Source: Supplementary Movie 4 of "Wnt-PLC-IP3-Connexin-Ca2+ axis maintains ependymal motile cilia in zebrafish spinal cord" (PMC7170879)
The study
Ependymal cells line the central canal of the spinal cord and carry motile cilia. The authors ask how these cilia are maintained, and test the role of Connexin43 (Cx43), a protein that forms gap junctions between neighbouring cells.

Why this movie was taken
To look at calcium in spinal ependymal cells of living embryos injected at the one-cell stage with a cx43 morpholino, which is meant to block Cx43 translation. A companion movie shows embryos given a control morpholino. The embryos are Tg(foxj1a:GCaMP6s) at 2 days post-fertilization: ependymal cells express the calcium indicator GCaMP6s (green, brighter when calcium rises). Confocal imaging, single panel, dorsal view, anterior to the left. The label reads 3 s per frame for 60 frames (about 3 min); the file has 59 frames and no running clock. Scale bar 20 µm (printed as 20,000 nm). The movie was identified from its caption and file order; no treatment is printed in the frames.

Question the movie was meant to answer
Does the calcium signal in spinal ependymal cells change over time in cx43 morphants, and if so, in which cells and how are changes in neighbouring cells related?

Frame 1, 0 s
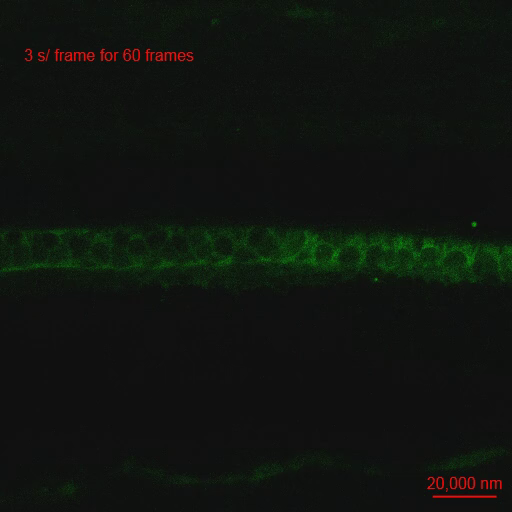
Ependymal cells line the spinal cord's fluid-filled central canal, and their motile cilia beat into that fluid. Here the foxj1a promoter, active in motile-ciliated cells, drives GCaMP6s, so brightness depends on both cytosolic calcium and the amount of sensor. In many epithelia, Cx43 channels let small messengers such as IP3 and calcium pass between neighbours, and Cx43 hemichannels can release ATP that triggers calcium release in nearby cells. The morpholino should reduce Cx43. The test is whether these cells still produce calcium transients, and whether any transient stays in one cell or spreads.

At the start, the ependymal cells form a narrow strip along the body axis, with no cell standing out as strongly active. Their cytoplasm is dim and outlines dark discs about 6–8 µm wide, most likely nuclei that largely exclude the sensor. A thin brighter line beside the anterior cells probably marks apical surfaces, perhaps with cilia, along the canal.

The posterior cells are somewhat brighter as a group. That could mean higher resting calcium, but more sensor or a slightly different focal depth would look the same. One frame cannot separate these, nor show how well Cx43 was depleted; changes within individual cells over time will be more informative.

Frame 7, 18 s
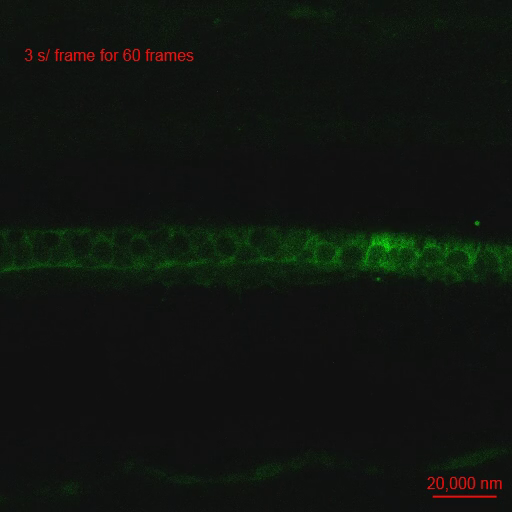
One posterior ependymal cell, or possibly two tightly packed ones, has just fired a calcium transient. The cell was not fully at rest beforehand: its GCaMP6s signal crept up by about a third between 0 and 15 s, while anterior cells stayed flat, so a slow calcium leak or weak release may have preceded the main rise, though a slight focus change is possible. By 18 s the sensor then nearly doubled in the cytoplasm around one nucleus and across most of the strip's width there. A jump this fast and this sharply bounded cannot come from new sensor or a shift in focus, so cytosolic calcium probably rose. The source could be IP3-triggered release from the endoplasmic reticulum or entry through membrane channels; the movie does not separate them.

These cells can therefore still raise calcium after cx43 morpholino injection, either without Cx43 or with what remains of it. The cell just posterior also brightens slightly, by roughly a tenth over 15 s, far less than the firing cell, and the anterior cells show no comparable rise. Because the signal was caught in only one frame, it is too early to say whether it stays local; a spreading messenger should brighten adjacent cells next.

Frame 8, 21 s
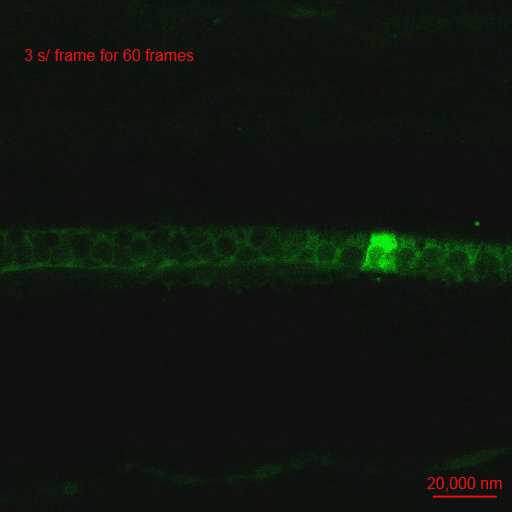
The same posterior ependymal cell has driven its calcium much higher, while its neighbours have not joined in with a comparable rise. GCaMP6s now fills the cell from one side of the strip to the other and stops sharply at its borders. The area over the nucleus brightens too, probably because some sensor is nuclear or cytoplasm lies above and below it. Only one nucleus is clear, which favours a single cell, although the very bright cap could belong to a second, overlapping one. GCaMP6s relaxes within about a second or less in vitro [PMC5138832], so brightening over several seconds suggests calcium itself is still climbing.

The cell just anterior stays near rest, and the one just posterior holds the small rise it had at 18 s without following this much larger increase, so no full-sized wave has spread. In the mouse cochlea, intercellular calcium waves travel at about 1–7 µm/s, the slower kind through connexin channels [PMC6312409], so a wave of that sort could have entered a neighbour by now. Reduced Cx43 coupling could explain this confinement, but so could transients that are normally cell-autonomous; the control embryos are needed to tell.

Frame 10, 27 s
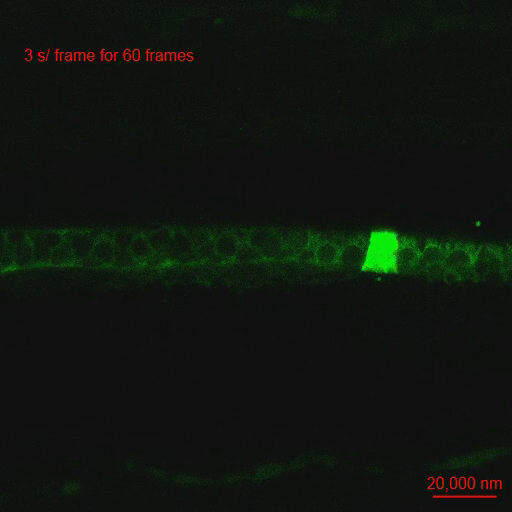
The posterior ependymal cell is holding its calcium high rather than firing a brief spike. GCaMP6s filled the remaining dimmer region, around and over the nucleus, by 24 s, and at 27 s the whole cell is uniformly bright, probably through continued store release, channel entry or both. Calcium may also have reached nuclear sensor, but light from cytoplasm above and below could hide the nucleus too. The signal now looks saturated, so a plateau, further rise or small fall cannot be told apart, nor can a second overlapping cell be excluded.

Other cells are active more faintly. A cell in the anterior third of the strip, some 70 µm from the first, has brightened by about a third since 18–21 s, mainly along the putative apical line and within what look like its own borders. At the anterior edge of the field another apical patch is just starting to brighten. These sites are too far from the first cell, and the cells between too quiet, for a simple spreading wave.

About 9 s after the transient was first seen, the cells touching the first one show no comparable rise. The posterior neighbour remains only modestly above its starting level and the anterior one near rest. The large signal is therefore confined so far, but that does not identify loss of Cx43 as the cause.

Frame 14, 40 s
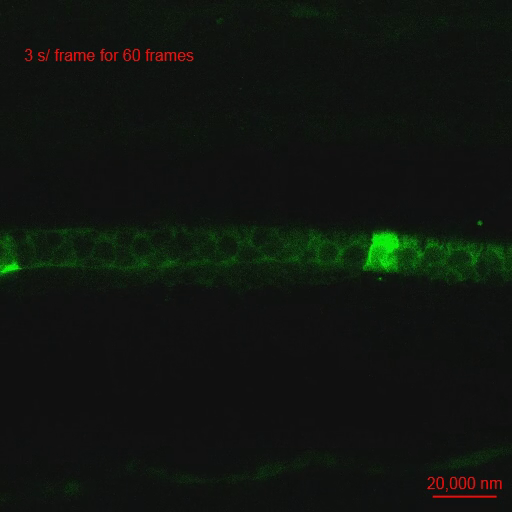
The posterior ependymal cell is now clearing its calcium while a cell at the anterior edge of the field climbs toward its own peak. The posterior cell's GCaMP6s stayed near saturation through 34 s, began to fade by 37 s, and by 40 s the area over its nucleus is visibly dimmer. Recovery over several seconds is slower than the sensor's decay alone would usually give, so pumps are probably outpacing a waning release or influx. The cap stays brightest, which may reflect more cytoplasm or a second cell.

Its immediate posterior neighbour has gradually joined in weakly. That cell's cytoplasm is now about half again as bright as at the start, and it kept rising while the first cell was already fading, so glow from the first cell cannot explain it. The next cell back is up by about a third, and the anterior neighbour shows no such rise. A small amount of messenger passing through residual junctions, or ATP released from the first cell, could do this; so could a shared upstream signal or a mild regional focus change.

The anterior-edge cell has brightened strongly since about 27 s, most along the putative apical line, with a weaker rise in its body. That could be a local calcium source or more sensor there. It lies about 120 µm from the first cell, and no visible wave links them. The faint rise in the anterior third of the strip peaked near 27 s and is subsiding, while the cell just anterior to it is slightly raised.

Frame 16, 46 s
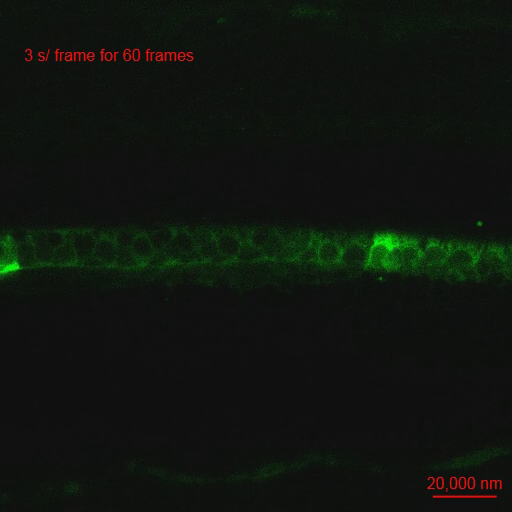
The posterior ependymal cell keeps clearing its calcium, probably by pumping it back into the ER and out across the plasma membrane. GCaMP6s fell at each step from 40 to 46 s, passing half its peak near 44 s, and the nucleus shows again as a darker disc. The area over it is still brighter than neighbouring nuclei, so the cell has not reached rest about 28 s after the transient appeared. The cap also fades but stays brightest. Because both regions decline together, they could be one cell with thicker cytoplasm there or two cells with similar timing.

The cells just posterior are carrying a weak rise of their own. The nearest one peaks at about 40 s and is now falling, the next peaks near 43 s, and the signal a few micrometres farther back is highest at 46 s, about a fifth above its start. The sequence would fit a faint, fading spread of roughly 1 µm/s, but 3 s sampling and such small changes make it only suggestive. The anterior neighbour stays near rest.

The anterior-edge cell is at its plateau, still strongest at the putative apical edge. Calcium should diffuse across a cell this small within a few seconds, so this lasting contrast favours sustained apical entry or release, more sensor there, or a separate cell, over one brief local pulse. The cell beside it stays near rest.

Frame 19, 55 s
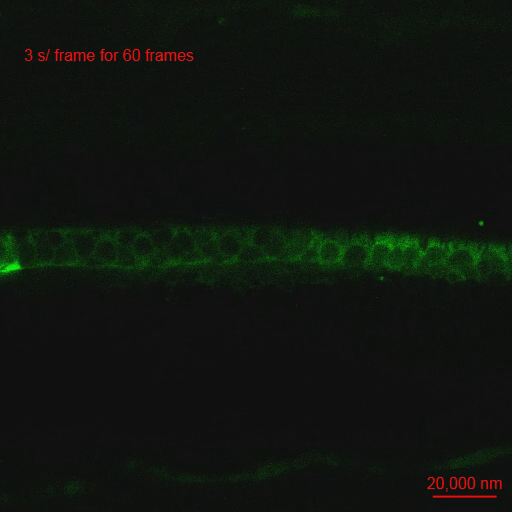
The posterior ependymal cell has now removed most of its calcium load but is not yet at rest. GCaMP6s kept falling through 49, 52 and 55 s to about a seventh of its peak rise; the nucleus is again a dark disc, and the cell blends with its neighbours. Such recovery shows that its calcium clearance works and argues against a dying cell with uncontrolled calcium entry. It blends partly because the cytoplasmic band in the next posterior cell is itself still raised, by about a sixth over its starting level, and declining too; the match therefore does not settle whether the cap belongs to this cell or to an overlapping partner.

The event thus left a large transient in one cell and only a weak, delayed rise in those just behind it. That looks more like poor transmission than full recruitment, within this optical plane, but a shared input could give the same pattern.

The anterior-edge cell remains strongly active nearly 30 s after its onset and has only just begun to decline, still strongest at its putative apical edge. Its calcium entry or release is therefore probably sustained, while the cells beside it stay near rest. Farther along the anterior half of the strip, a cell just posterior to the one that was faintly active at 27 s has begun a weak rise of about 20 per cent, clearest along its apical line.

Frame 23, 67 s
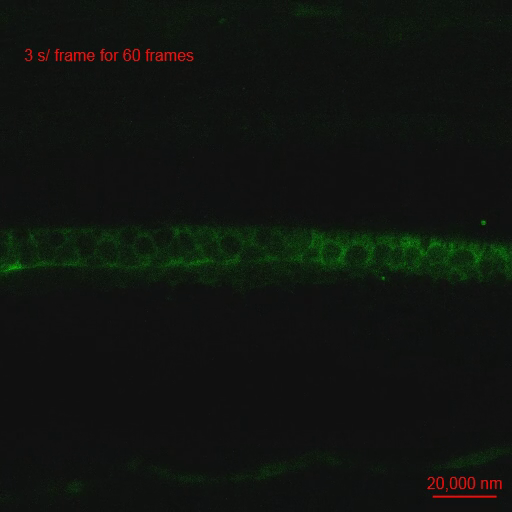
The anterior-edge ependymal cell is now ending its calcium rise too, so its entry or release was prolonged but not permanent. GCaMP6s fades gradually from 55–58 s, and by 67 s the cell body is approaching its neighbours' level while the putative apical edge keeps about a third of its peak rise. This parallel decline shows that much of the edge signal depended on calcium; extra sensor there could still exaggerate the contrast. The event has lasted about 40 s so far, and the cell is cut off by the field edge. The cells just posterior to it never clearly brightened.

Meanwhile the cell in the anterior half of the strip that had begun a weak rise has completed it: its GCaMP6s climbs to about 70 per cent above rest at 64 s, along its apical line and around its nucleus, and stops at its borders. It adjoins the region that was faintly active at 27 s, so adjacent cells can fire in turn, here more than 30 s apart. A slow messenger or independent firing would both fit.

The first posterior cell is now within about a tenth of its resting level, almost 50 s after it fired, and its posterior neighbours have also settled. It has not fired again.

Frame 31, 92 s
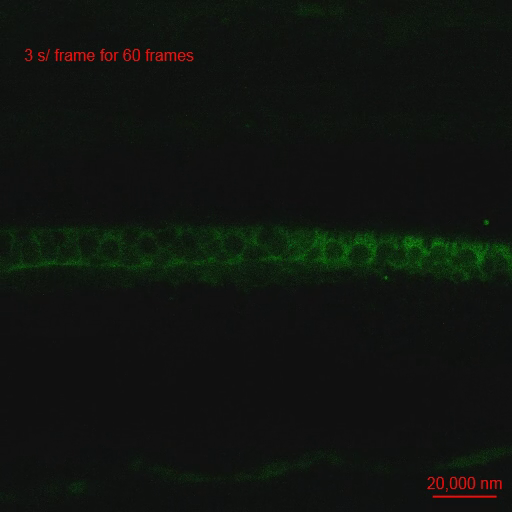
The anterior-edge ependymal cell finishes clearing its calcium, and the strip returns to weak, local activity. Its GCaMP6s signal at the putative apical edge keeps fading and reaches the level of the thin line running along its neighbours at about 85–88 s, so this event lasted nearly a minute. That line persists beside resting cells, so part of the edge's contrast is a standing feature, probably more sensor or cytoplasm there; the extra brightness that came and went was the calcium signal.

Two faint rises occur in this interval. In the anterior half of the strip, the cell active at 64 s recovers by about 80 s, while the region just posterior to it brightens by about a fifth and peaks near 76 s. Near the first posterior cell, its anterior neighbour, quiet throughout the large transient, brightens around its nucleus by roughly 30 per cent, peaks near 85 s and is easing by 92 s. That is a minute or more after the first cell fired, so it could be a late response to a slow signal, independent firing, or in part a small focus change.

No cell starts a large transient, and neither strongly active cell fires again. Large signals therefore remain sparse, but the cells between them are not silent.

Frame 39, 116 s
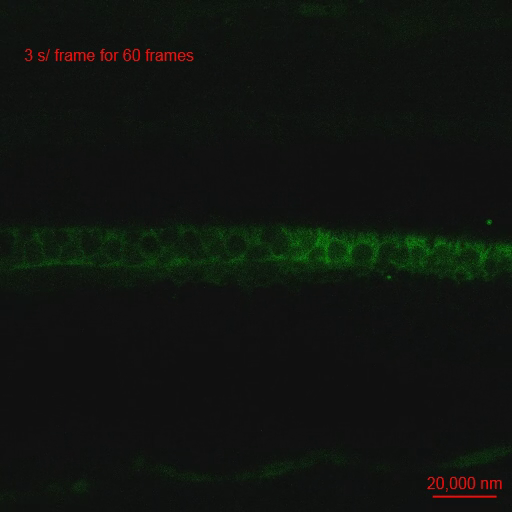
An ependymal cell at the posterior edge of the field has produced a smaller and briefer calcium rise, while a group of cells farther anterior rises more slowly. The edge cell's GCaMP6s starts up at 95 s, is clearly brighter by 98 s in the cytoplasm on one side of the strip, peaks about two-thirds above rest at 101–104 s, and is back near its earlier level by 116 s. The tissue drifts slowly posteriorly, carrying cells out of the field rather than in, so a bright cell entering view is unlikely, though a focus change at this cut-off edge is possible. The shorter, weaker rise probably means less calcium was released or admitted before pumps cleared it, or that only the margin of a larger event is visible. The cell just anterior to it shows no matching rise; spread posteriorly cannot be judged.

At the anterior end of the brighter posterior group, several adjacent cells respond over the same period. Cytoplasm around one nucleus brightens by about a quarter, highest near 101 s; the wedge of cytoplasm beside it climbs steadily to nearly half above its earlier level by 116 s; and the broader area just anterior to the wedge rises by about a third, highest at 113–116 s. The change stops at cell borders, so it is probably a slow calcium rise passing through or shared among neighbours, though a local focus change could contribute. Even here, neighbours can therefore be active close together in time, but weakly.

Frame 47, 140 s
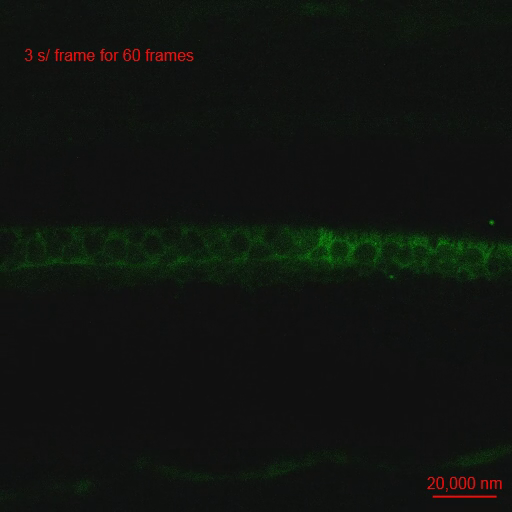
The weak calcium rise shared by the adjacent ependymal cells is now subsiding at different speeds. The area anterior to the wedge falls steadily from its 113–116 s peak and is near its earlier level by about 140 s. The wedge itself peaks at about 119 s, some 60 per cent brighter than it was before 90 s, stays high until about 134 s and is only slowly declining at 140 s. Because it brightened from an ordinary level and is now falling, the wedge is more likely a cell in a prolonged calcium rise than one that simply holds more sensor, although it was already somewhat bright at rest. Slower clearance or continued entry could keep it raised after its neighbour recovers; slow focus change remains a possible contributor.

The cell at the posterior edge loses the rest of its excess GCaMP6s signal, as expected if pumps are clearing a small calcium load, and the cell just anterior to it still shows no delayed response. No cell fires a new large transient, and neither of the first two strongly active cells refires.

Most cells thus stay near resting calcium, with departures that are mainly weak, and long-lasting in some cells.

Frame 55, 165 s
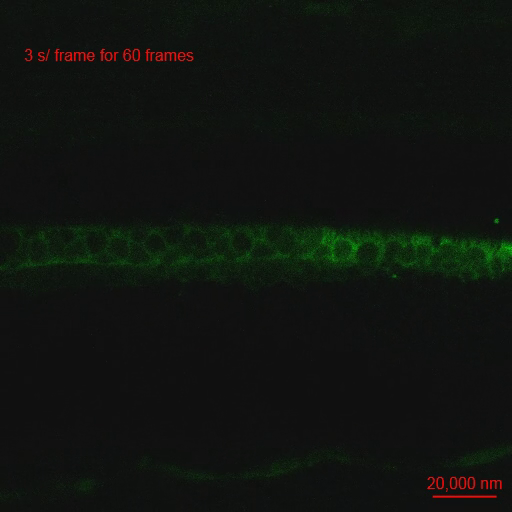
An ependymal cell at the posterior edge of the field has begun another calcium rise, so these cells can still break from rest late in the recording. Its GCaMP6s stays near baseline through about 153 s, is clearly higher by 162 s and has about doubled at 165 s. The signal is strongest in the cytoplasm beside the nucleus on one side of the strip, with a weaker rise around the nucleus itself. Calcium release or entry is therefore probably still outpacing the pumps.

This is very probably the same cell that fired roughly a minute earlier: once the slow drift is allowed for, both rises fill the same patch and stop at the same slanting anterior border, although the cut-off edge hides the rest. Such repeated firing suggests that its stores and channels recover within a minute.

The cell just anterior shows no comparable rise, and the first two strongly active cells remain quiet. The wedge of cytoplasm farther anterior has kept fading from its long rise. Spread from the edge cell is not visible so far, but this event has only begun and its posterior side is out of view.

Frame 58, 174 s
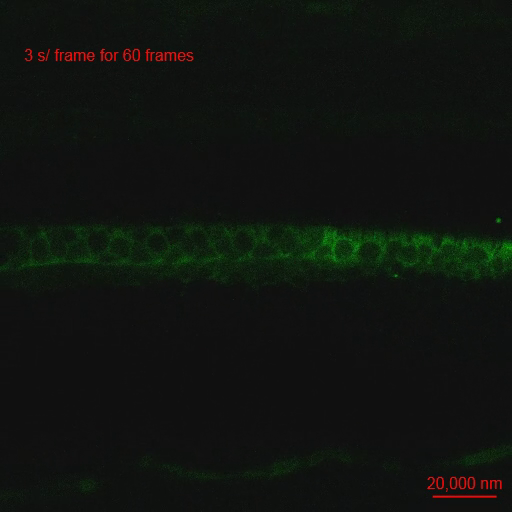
The ependymal cell at the posterior edge has stopped raising its calcium, so release or entry is now probably about matched, or slightly exceeded, by the pumps. Its GCaMP6s stays raised through 168–171 s and is slightly lower at 174 s, with a slightly smaller bright area. Because drift is carrying this cell out of the field, that shrinkage is not firm evidence of recovery, and the recording ends before the event does. The cell just anterior still shows no matching rise about 12 s after the signal was first clear, and no other cell starts a large transient.

Over these three minutes, the cx43-morpholino embryo's ependymal cells produced two large transients and two smaller ones, the last two very probably in one cell. Other cells made weaker rises, some next to each other and in loose sequence, including a faint one behind the first large transient, but no large transient recruited a neighbour to a similar level. Calcium signalling therefore persists, but strong signals are sparse and local. In the companion control embryo many adjacent cells become strongly bright and stay so for a minute or more, which fits reduced Cx43 limiting recruitment. One embryo of each kind, with unknown Cx43 depletion and imaging settings, cannot prove it.

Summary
Ependymal cells lining the central canal expressed GCaMP6s under foxj1a, so rapid brightening of a cell relative to its neighbours reports rising cytosolic calcium. In this cx43-morpholino embryo most cells stayed near rest. One posterior cell crept up slightly, fired from about 18 s, was near saturation from 24 to 34 s, fell to half by about 44 s and reached rest at about 70 s. An anterior cell at the field edge rose from about 27 s, strongest along its putative apical line, and recovered by about 85–88 s. A cell at the posterior edge made a smaller rise from 95 to about 116 s, and very probably the same cell fired again from about 160 s until the movie ended. Weaker rises, roughly 20–70 per cent, came and went elsewhere: behind the first cell (peaking at about 40–46 s), in the anterior half of the strip (27, 64 and 76 s), just anterior to the first cell (85 s) and in adjacent cells around a bright wedge (101–119 s). Calcium probably came from stores or membrane channels and was removed by pumps; the movie identifies neither. Slow posterior drift, about 6 µm in all, cannot explain the large transients.

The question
Yes, calcium changed over time. Strong rises were few, and no visible neighbour followed with a rise of similar size. The first posterior cell shows this best: between 0, 27 and 55 s it went from rest to near saturation and most of the way back, while its anterior neighbour stayed near rest and its posterior neighbour rose only by about half, later and briefly. Neighbours were therefore not wholly independent. Weak rises in adjacent cells, sometimes in sequence, could be residual coupling, a slow extracellular signal, shared input or, for the smallest, focus change. The answer is partial for the edge cells (55, 116 and 174 s), because their outer neighbours are out of view, and one optical plane cannot exclude spread above or below.

The companion control embryo looks different. One or two cells are already bright at the start, others join over the next two minutes, and by about two minutes roughly half the strip is strongly bright, in runs of touching cells that often stay high for a minute or more. Recruitment there is patchy, with cells lighting up apart and the gaps filling later. This contrast fits Cx43 supporting recruitment and long activity. It rests on one embryo of each kind; the control strip is also about twice as bright at rest, so sensor level, resting calcium or imaging settings may differ. Replicates and a measure of Cx43 depletion are needed.

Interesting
The first posterior transient took about 50 s from firing to rest, with a plateau of about 10 s near saturation. This could mean sustained store release or entry; the duration is fairly certain, the mechanism unknown. Blocking IP3 receptors, SERCA or surface channels, with a lower-affinity sensor to avoid saturation, would separate these.

Behind that cell, weak rises peaked in order over about 10 µm in several seconds, near 1 µm/s. Slow connexin-dependent waves in the mouse cochlea run at 1–3 µm/s [PMC6312409], so residual junctional spread is one guess; confidence is low. Faster imaging with gap-junction and purinergic blockers in control and morphant embryos would test it.

The anterior cell's signal stayed strongest at its putative apical edge. That could mean local apical entry, more sensor there, or a different cell type: cerebrospinal-fluid-contacting neurons carry a motile cilium and concentrate Pkd2l1 in their apical extension [PMC6143598], though whether this line labels them is unknown. Ratiometric sensors and cell-type markers, with simultaneous imaging of cilia beating, could test it.

The posterior-edge cell fired twice about a minute apart, so some cells are probably repeat firers. The overlap after drift correction is good, but the cell is cut off by the field edge. Longer, drift-corrected imaging of a wider volume with nuclear labels would confirm it.

